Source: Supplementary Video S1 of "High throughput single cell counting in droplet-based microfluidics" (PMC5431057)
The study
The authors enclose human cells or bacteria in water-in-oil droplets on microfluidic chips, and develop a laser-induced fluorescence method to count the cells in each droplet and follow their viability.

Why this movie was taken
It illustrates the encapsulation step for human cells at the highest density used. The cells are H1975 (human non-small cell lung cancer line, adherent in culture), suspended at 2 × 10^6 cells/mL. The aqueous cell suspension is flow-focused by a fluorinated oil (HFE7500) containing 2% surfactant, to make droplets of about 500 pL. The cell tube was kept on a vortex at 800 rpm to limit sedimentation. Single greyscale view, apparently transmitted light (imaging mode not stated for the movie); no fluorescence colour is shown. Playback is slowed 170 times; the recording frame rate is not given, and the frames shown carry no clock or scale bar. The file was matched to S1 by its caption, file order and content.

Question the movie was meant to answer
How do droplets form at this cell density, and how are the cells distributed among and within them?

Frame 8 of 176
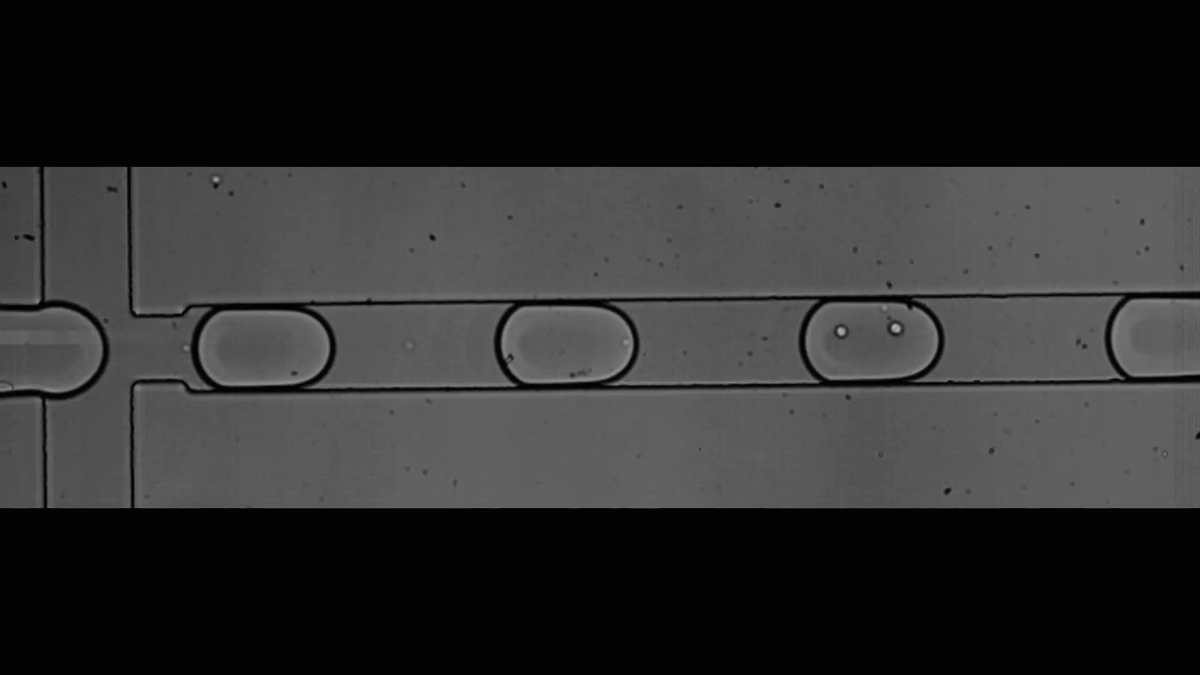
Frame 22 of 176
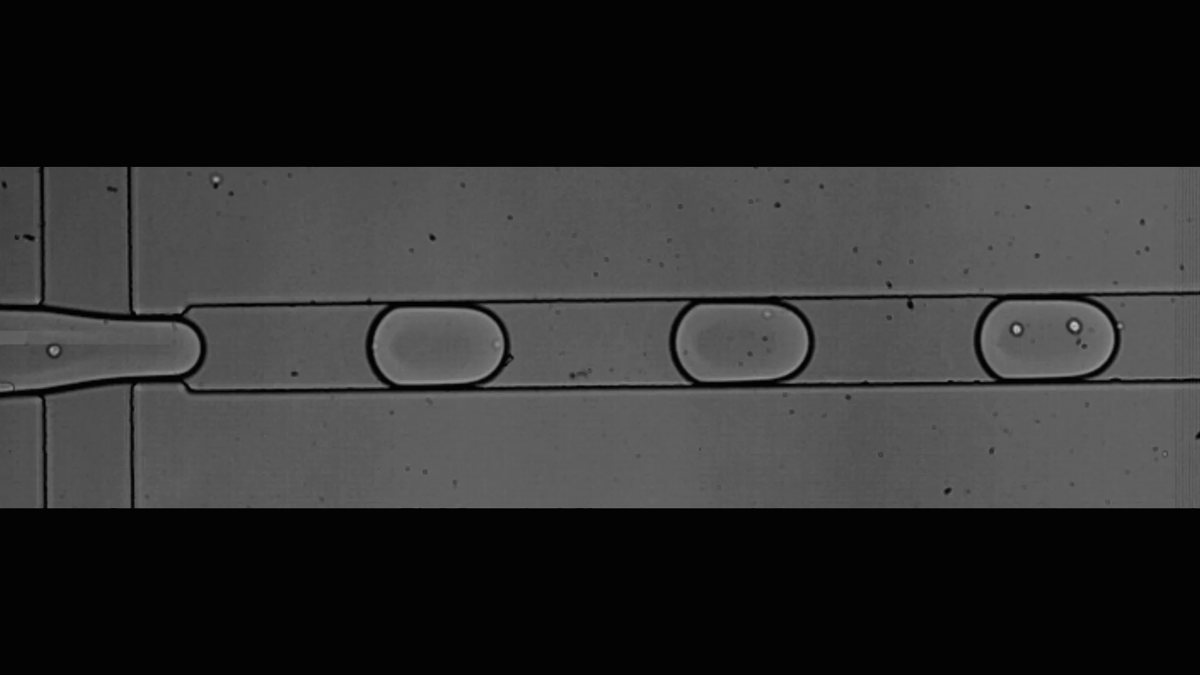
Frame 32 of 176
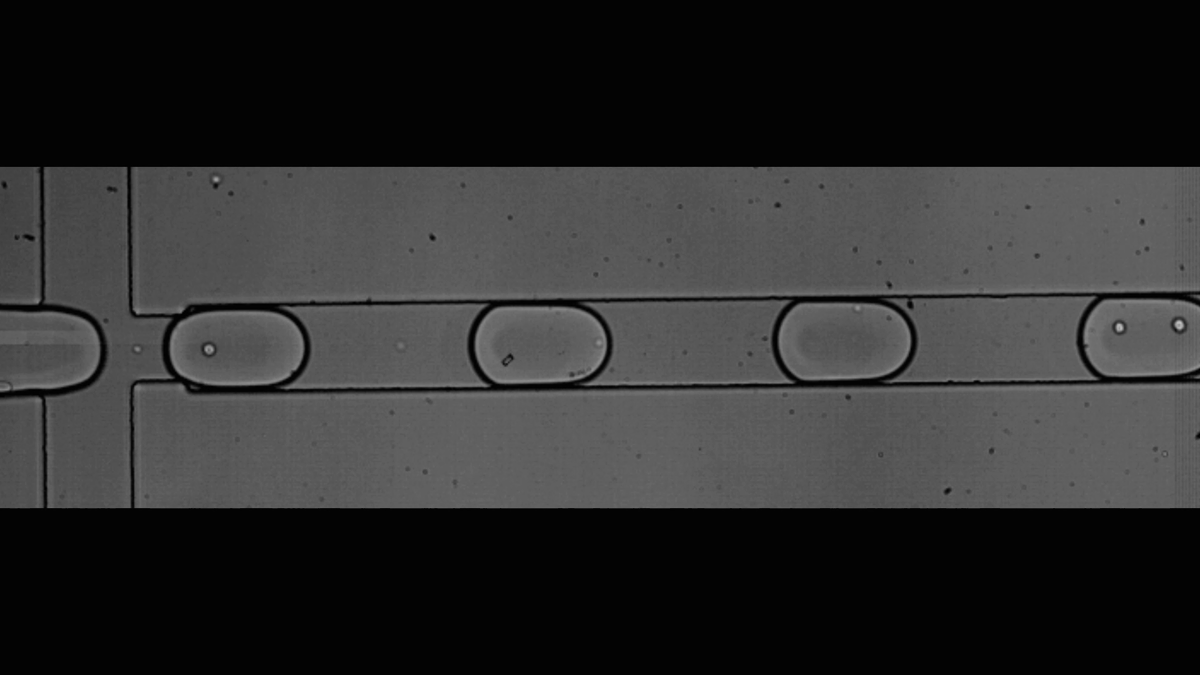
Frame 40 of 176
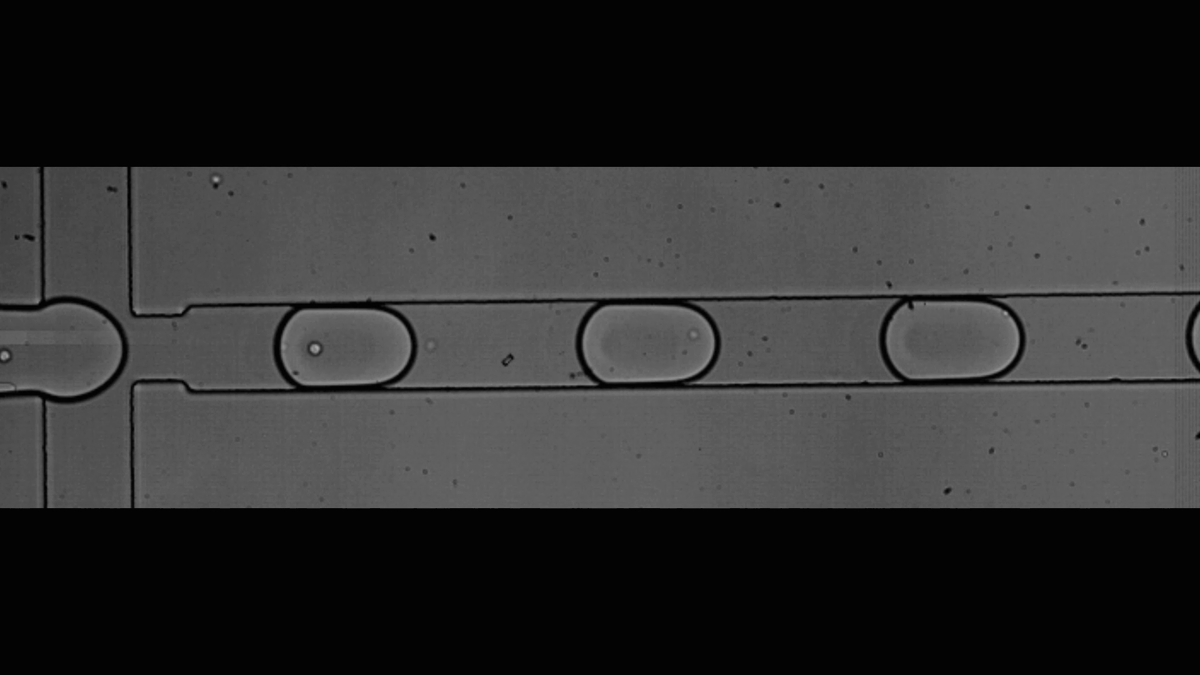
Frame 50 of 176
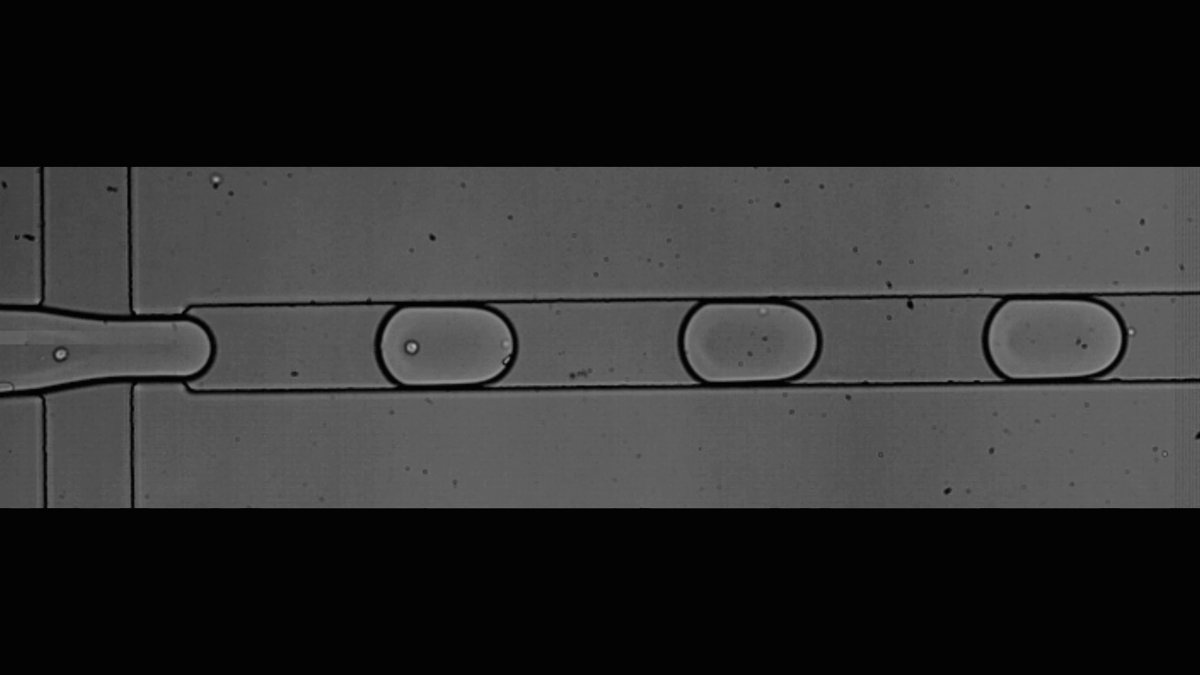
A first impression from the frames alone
Satellites from each pinch-off follow a repeated path past successive droplets, usually along the same flank. A tiny body lies at the neck after every break sampled (frames 8, 32, 58, 86, 112, 136, 164), whether or not a cell was enclosed. The bodies first catch up with the new droplet's rear, then lag into the gap and meet the next droplet's front. In most cycles one then moves onto that droplet's flank and later leaves ahead of it. The flank is the same one each time (frames 22-31, 46-58, 101-112, 131, 151-164), which the earlier notes did not point out. A one-sided path suggests an asymmetry in wall geometry, depth or oil flow. The bodies could be aqueous satellites in the oil corners that visit several droplets without merging. If so, they could carry medium or small debris between otherwise separate compartments.

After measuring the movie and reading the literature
Tiny leftover drops loop through the oil gap
Each of seven droplet break-offs left a tiny body in the oil, and in six of eight droplets where such a body reached the front it then swung along the same side of that droplet before leaving ahead, while in the other two it went straight ahead.

Not tested: what the bodies contain, their depth, and why one side is preferred. These need dye, focus control and swapped oil inlets.

The movie shows lung cancer cells being enclosed in water droplets in oil. A first reader saw a tiny body at every break and a repeated path along one side of the droplets. I checked this in all 60 distinct images.

The observation holds. At seven of seven breaks a single body appears on the midline behind the new droplet, and none is there one image earlier. It rides on its mother's rear, then drops into the oil as a faint spot. In five of five measured cycles it then moves at about a quarter of droplet speed. The next droplet picks it up at the nose. In six of eight droplets the body then slides back along the upper flank, turns and comes forward again. Two tests agree, one of them free of any template. In two of eight it goes straight ahead. No body used the lower flank. Exit ahead was in view in six of eight; the movie ended before the other two.

The reading needs narrowing. A body leaving ahead of the next droplet has returned to the gap in which it was born. I could follow three bodies from birth to exit. None was seen to pass a whole droplet, and none was seen to get back to its mother, because the field ends. So a loop confined to one oil plug is likely but not shown complete. It is what established segmented-flow physics predicts for a small tracer. Water is the likely content. Merging was not seen, and transfer of medium was not tested.

The choice between flank and midline may be set by where the body sits at the nose: two midline bodies lay less than a pixel further forward than five flank bodies. This was noticed after the fact. The preferred side has no proven cause. Bodies sat slightly toward the upper side in all seven measured, but by amounts close to the measuring error, and one body with the same offset took no flank. The chip is drawn symmetric and the nozzle is centred within 0.6 px. Six paths on one chip cannot settle it.

The text passages, figures and supplement pages I opened do not report these bodies. Satellites at break-off are known, as is recirculation in moving plugs. What is left is one tracked example of known physics. The second movie cannot test it.

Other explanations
1. Debris or small cells rather than water (10%). For: contents untested; d7 carries a small internal body. Against: one body at 7 of 7 breaks, similar brightness, same path.
2. Optical ghosts or chip dirt (under 2%). Against: dirt is dark and fixed; these move at three speeds.
3. Misjoined objects (7%). For: identity is weakest at the rear cap and when dark rims are crossed, followed partly by eye. Against: one body per gap and matching timing.
4. A real asymmetry of depth, corners or oil supply as main cause of the side (30%). Not testable here. Against a large in-plane one: design symmetric, nozzle centred within 0.6 px.
5. No true side bias (about 10%): 0.03 by chance, and the six cycles share one condition.
6. Hopping forward along the train, as the first reader suggested (5%): 0 cases seen of passing a whole droplet; the field limits this test.

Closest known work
PMC10055132 (opened in passages) is nearest: satellites form at break-off of the main droplet, move in and out of the nozzles with backflow, and earlier devices sort satellites from T-junction and flow-focusing makers. Same: pinch-off satellites carried by the outer flow. Differs: step emulsification with pillars; no oil plug, loop or side preference.
PMC9144237 (opened in passages): modelled recirculation in a moving plug, vortices symmetric about the centreline. Differs: inside the droplet, simulated, no satellites.
PMC8304737 and PMC6189802, abstract openings only: cells orbiting inside droplets; recirculation in slugs around Taylor bubbles.
Left as new: the tracked satellite path in an oil plug, 6 upper and 2 midline of 8. Searches cover PubMed Central titles and abstracts and reach little fluid mechanics, so absence there is weak evidence.

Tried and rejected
Against or unusable: the first tracker drifted to the rim after the nose (flank values discarded); the raw path score could not separate upper from lower because of the bright rim (lower scores equalled or exceeded upper in d4, d5); a check's nose centroids followed the rim and some birth peaks were the meniscus; the first wall fit was wrong (redone). A check used d4 as its template, so d4's low score there was partly circular; the template-free mirror test repeats it (0.85), although its lower-path maxima at arbitrary shifts reach 1.4-2.1, a smaller margin than a check. Lateral offset as the cause of the midline exits was rejected: d4 had y -1.0, like flank bodies, and d7 took the flank from -0.5. A cell inside as the cause was rejected: d5, d6, d7 carry cells and take the flank; d4 carries one and does not. Flank dark-line offsets (about 1.5 upper, 1.8 lower px) are sub-pixel and not used. No physical speed: frame rate unknown.

